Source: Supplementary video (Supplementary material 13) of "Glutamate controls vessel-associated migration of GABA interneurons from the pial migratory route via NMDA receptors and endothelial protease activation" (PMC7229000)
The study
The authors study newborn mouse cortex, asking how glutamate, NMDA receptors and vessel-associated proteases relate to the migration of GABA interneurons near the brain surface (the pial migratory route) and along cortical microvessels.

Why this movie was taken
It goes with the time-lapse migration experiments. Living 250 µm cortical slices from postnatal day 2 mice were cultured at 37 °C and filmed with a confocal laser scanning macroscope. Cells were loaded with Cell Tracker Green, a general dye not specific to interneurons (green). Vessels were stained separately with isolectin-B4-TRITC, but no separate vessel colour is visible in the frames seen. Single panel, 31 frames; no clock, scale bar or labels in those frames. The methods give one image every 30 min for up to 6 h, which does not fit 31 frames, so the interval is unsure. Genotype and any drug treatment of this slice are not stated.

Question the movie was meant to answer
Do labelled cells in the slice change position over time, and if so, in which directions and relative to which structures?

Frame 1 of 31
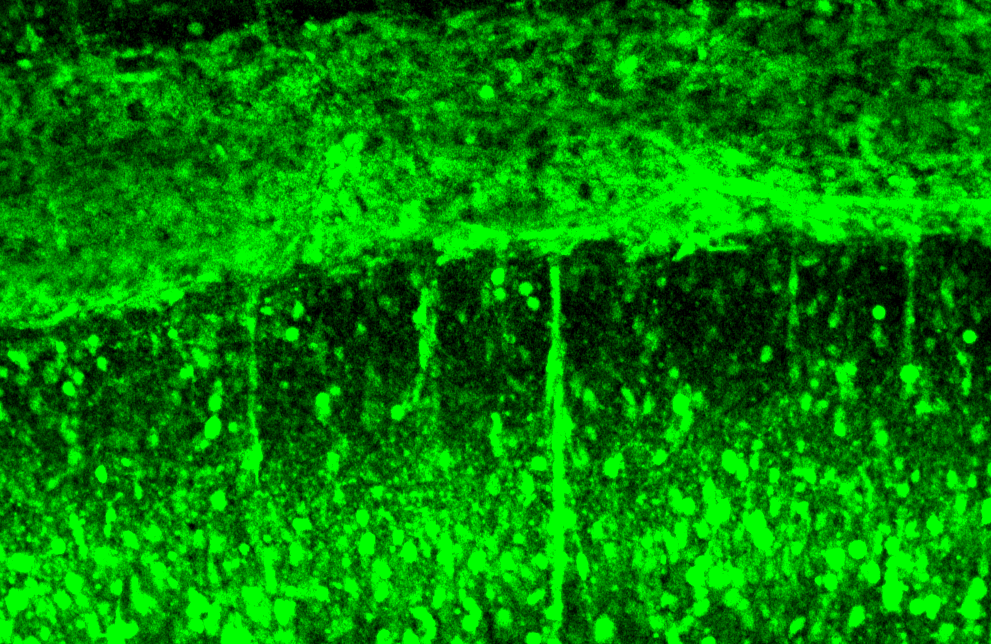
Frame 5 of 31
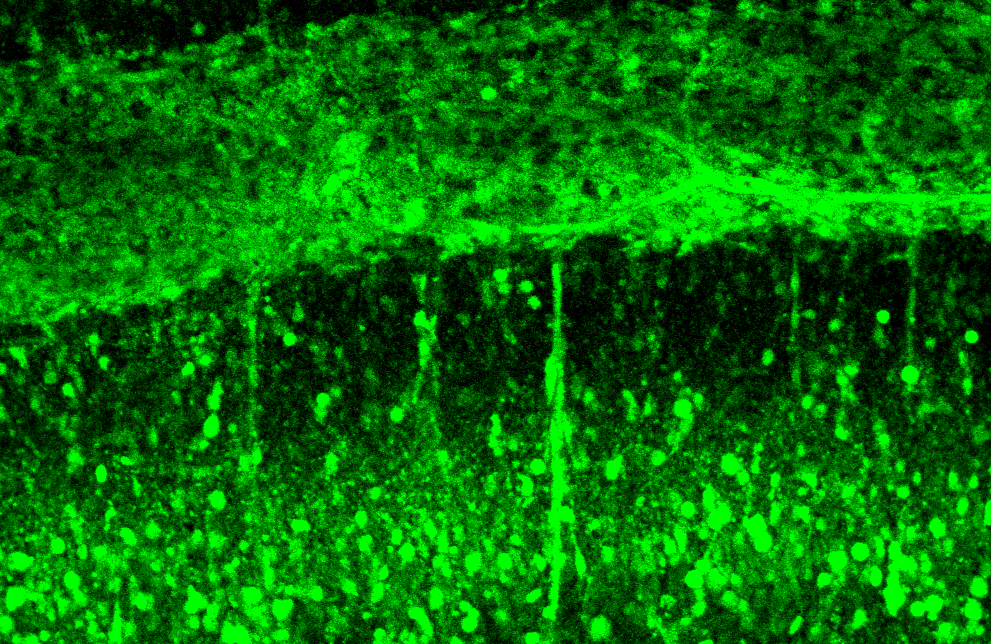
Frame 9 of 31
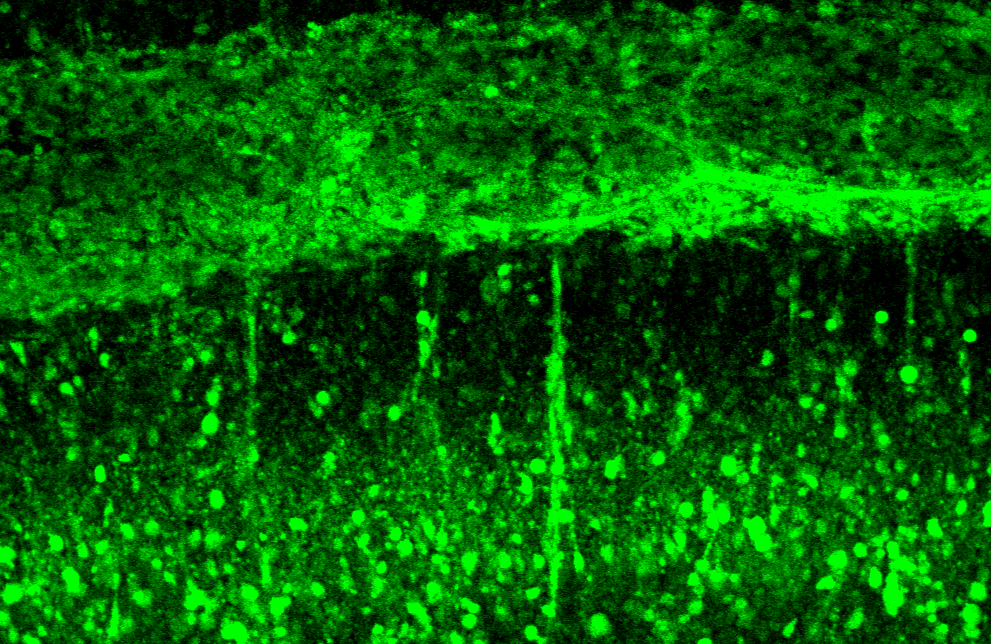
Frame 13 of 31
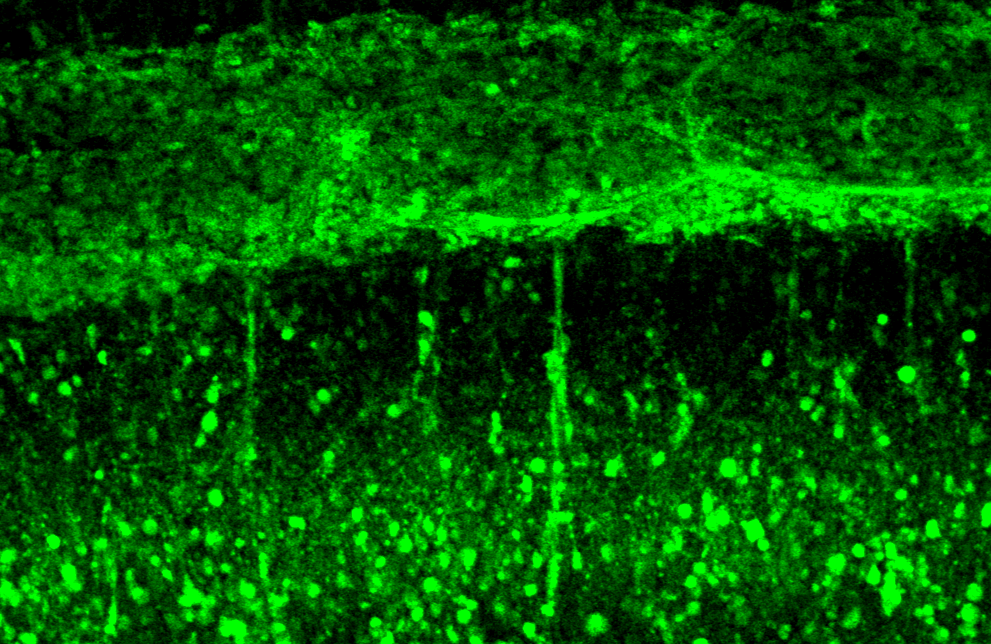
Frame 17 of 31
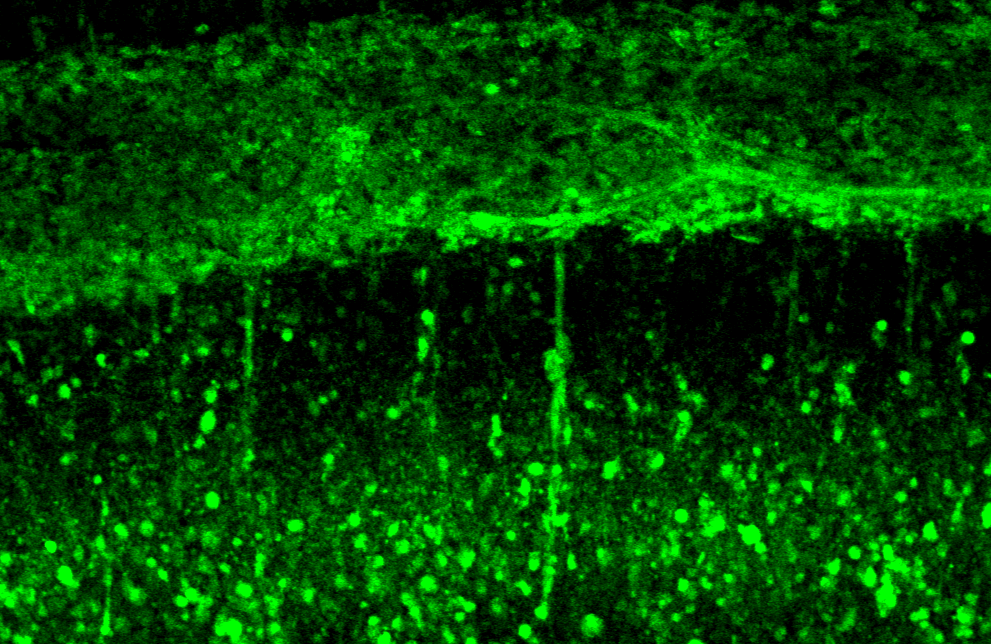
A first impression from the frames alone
One cell switches from subpial tangential travel to inward radial travel. Seen in frames (followed closely in notes 1-3; hard to resolve on the contact sheets): a compact cell becomes long, moves under the pia with a fine process ahead of its body, then turns inward and merges with plate somata, nearly twenty cell-body widths in all, while its neighbours stay put. Established: postnatal interneurons use the marginal zone and then turn radially. Inference: this may capture the decision to leave the pial route. The turn happens in open layer I between tracks and not visibly on the probable vessel, so a local cue other than a vessel may trigger it. A microglial cell remains possible.

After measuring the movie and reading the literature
One migrating cell turns from surface into cortex
In a living slice of newborn mouse cortex, one dye-filled cell travels under the brain surface and then bends inward into the deeper cell layer, while a second cell makes the opposite, outward turn.

What cannot be tested comes first. The dye is general, there is no vessel or glial colour, no depth and no second movie. Cell type and the cause of the turn are therefore inferred, and the number of inward turners is one.

The movement itself is real. After local registration, fixed neighbours shift 2-5 px while one body travels 203 px, about 15 cell diameters, between frames 3 and 13. It runs under the pia, crosses the outermost thin track, stretches a process ahead of itself at frame 6, bends that process inward at frame 7 and follows it down. The time-ordered ridge beats all frame permutations (p=0.002) and 0 of 390 displaced copies of the path score as well. The path was drawn on the same data, so this shows order and rarity rather than independent detection.

Two details change the story. At frames 2-3 the cell is stepping outward, so the path is an arch, not a simple exit from the pial stream. And it does not stop among the plate cells: the ridge continues, pauses around frames 18-21 and moves on, with less certain identity. A second tested cell does the reverse, leaving the thick central track and turning outward by frame 23. Of two tested turners, one goes in and one goes out.

The first reader placed the turn in open layer I. A faint radial line in fact lies there before and after the cell. But such lines are common: a random position is within 6 px of one 25-57% of the time, and the second turn has no convincing line. So neither 'line-guided' nor 'cue other than a vessel' is shown. What is seen is only that each cell passes a conspicuous track without following it.

The best reading is a marginal-zone interneuron exploring in several directions (about 70%); an astrocyte progenitor or microglial cell remains possible.

The source paper cites this video for outside-in movement near vessels and plots radial and tangential speeds separately; Figs 1 and 8 and Supplementary Fig. 8 show no switching cell. The behaviour is known: in E16 slices 8% of interneurons touched by radial glial endfeet turn inward, and one filmed cell rose, went lateral and turned back; at P0-P3 these cells move in all directions in vivo. What remains is a clean example from a P2 slice, a small counterweight to a purely outside-in, vessel-led picture. No rate or frequency can be given: scale and interval are uncertain, and an automatic census failed its shuffled control.

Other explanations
(a) Turn without any visible structure, from a diffuse local cue or an intrinsic random change of direction, about 45%: the conspicuous tracks are not at the turn, line coincidence is expected by chance in 25-57% of positions, and the second turn has no line. Against: the inward leg keeps to x 836-842 beside a line present beforehand. (b) Guidance by the faint line as radial glial fibre or dendrite, about 20%: precedent; line identity unknown. (c) Guidance by it as a fine vessel, as in the source paper, about 15%: no vessel channel; the cell passes one probable vessel without following it. The remaining 20% is undecided. Identity rivals: (d) erratically migrating astrocyte progenitor, about 15%: fast and direction-changing in slices; the long process ahead of the body argues for a neuron but does not exclude it. (e) Microglial cell, about 10%: smooth bipolar form and sustained travel argue against. (f) Two cells joined in f3-13, about 5%; in f18-24, about 25%, where a brighter round body appears. (g) Drift, focus or bleaching, under 1%: neighbours stay within about 5 px.

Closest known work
Nearest, opened by passages: PMC1950908 (Yokota 2007). E16 slices; 8.0% of marginal-zone interneurons contacted by radial glial endfeet turn inward into the plate, and Movie S18 shows one that rose to the top, went lateral, then turned back. Same: arch path and inward turn. Differs: embryonic, GFP-defined interneurons, labelled glia; here P2, general dye, unlabelled line. PMC3236753 (Inada 2011, opened by passages): in vivo P0-P3 multidirectional marginal-zone migration at 31-45 um/h; names radial migration from marginal zone to plate as a known mode. PMC9630450 (opened by passages): erratic and vessel-guided astrocyte progenitors, the main non-neuronal rival. Seen in search only: PMC9974137, PMC11412908, PMC5167520. LEFT AS NEW: only that single dye-filled cells in one P2 slice show an inward turn (1 of 2) and an outward turn (1 of 2) within one film.

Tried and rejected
Automatic census of movers failed its null: 24/20/19 tracks in three tiles against time-shuffled means of 18.5/18.5/16.6 and maxima 24/24/22; no direction counts are reported. Line-guided turning as a general rule: rejected, chance coverage 25-57% and no convincing line at the second turn. The x~842 line itself has a row-to-row continuity of only 0.55 in f1-5 (0.89 in f14-31) and is clear only at y~270-310. Search on the left side of layer I did not find the described cell. A possible third mover near x~918, f12-17, is too faint to claim. The first registration script failed on an argument. Scale could not be taken from Fig. 5.

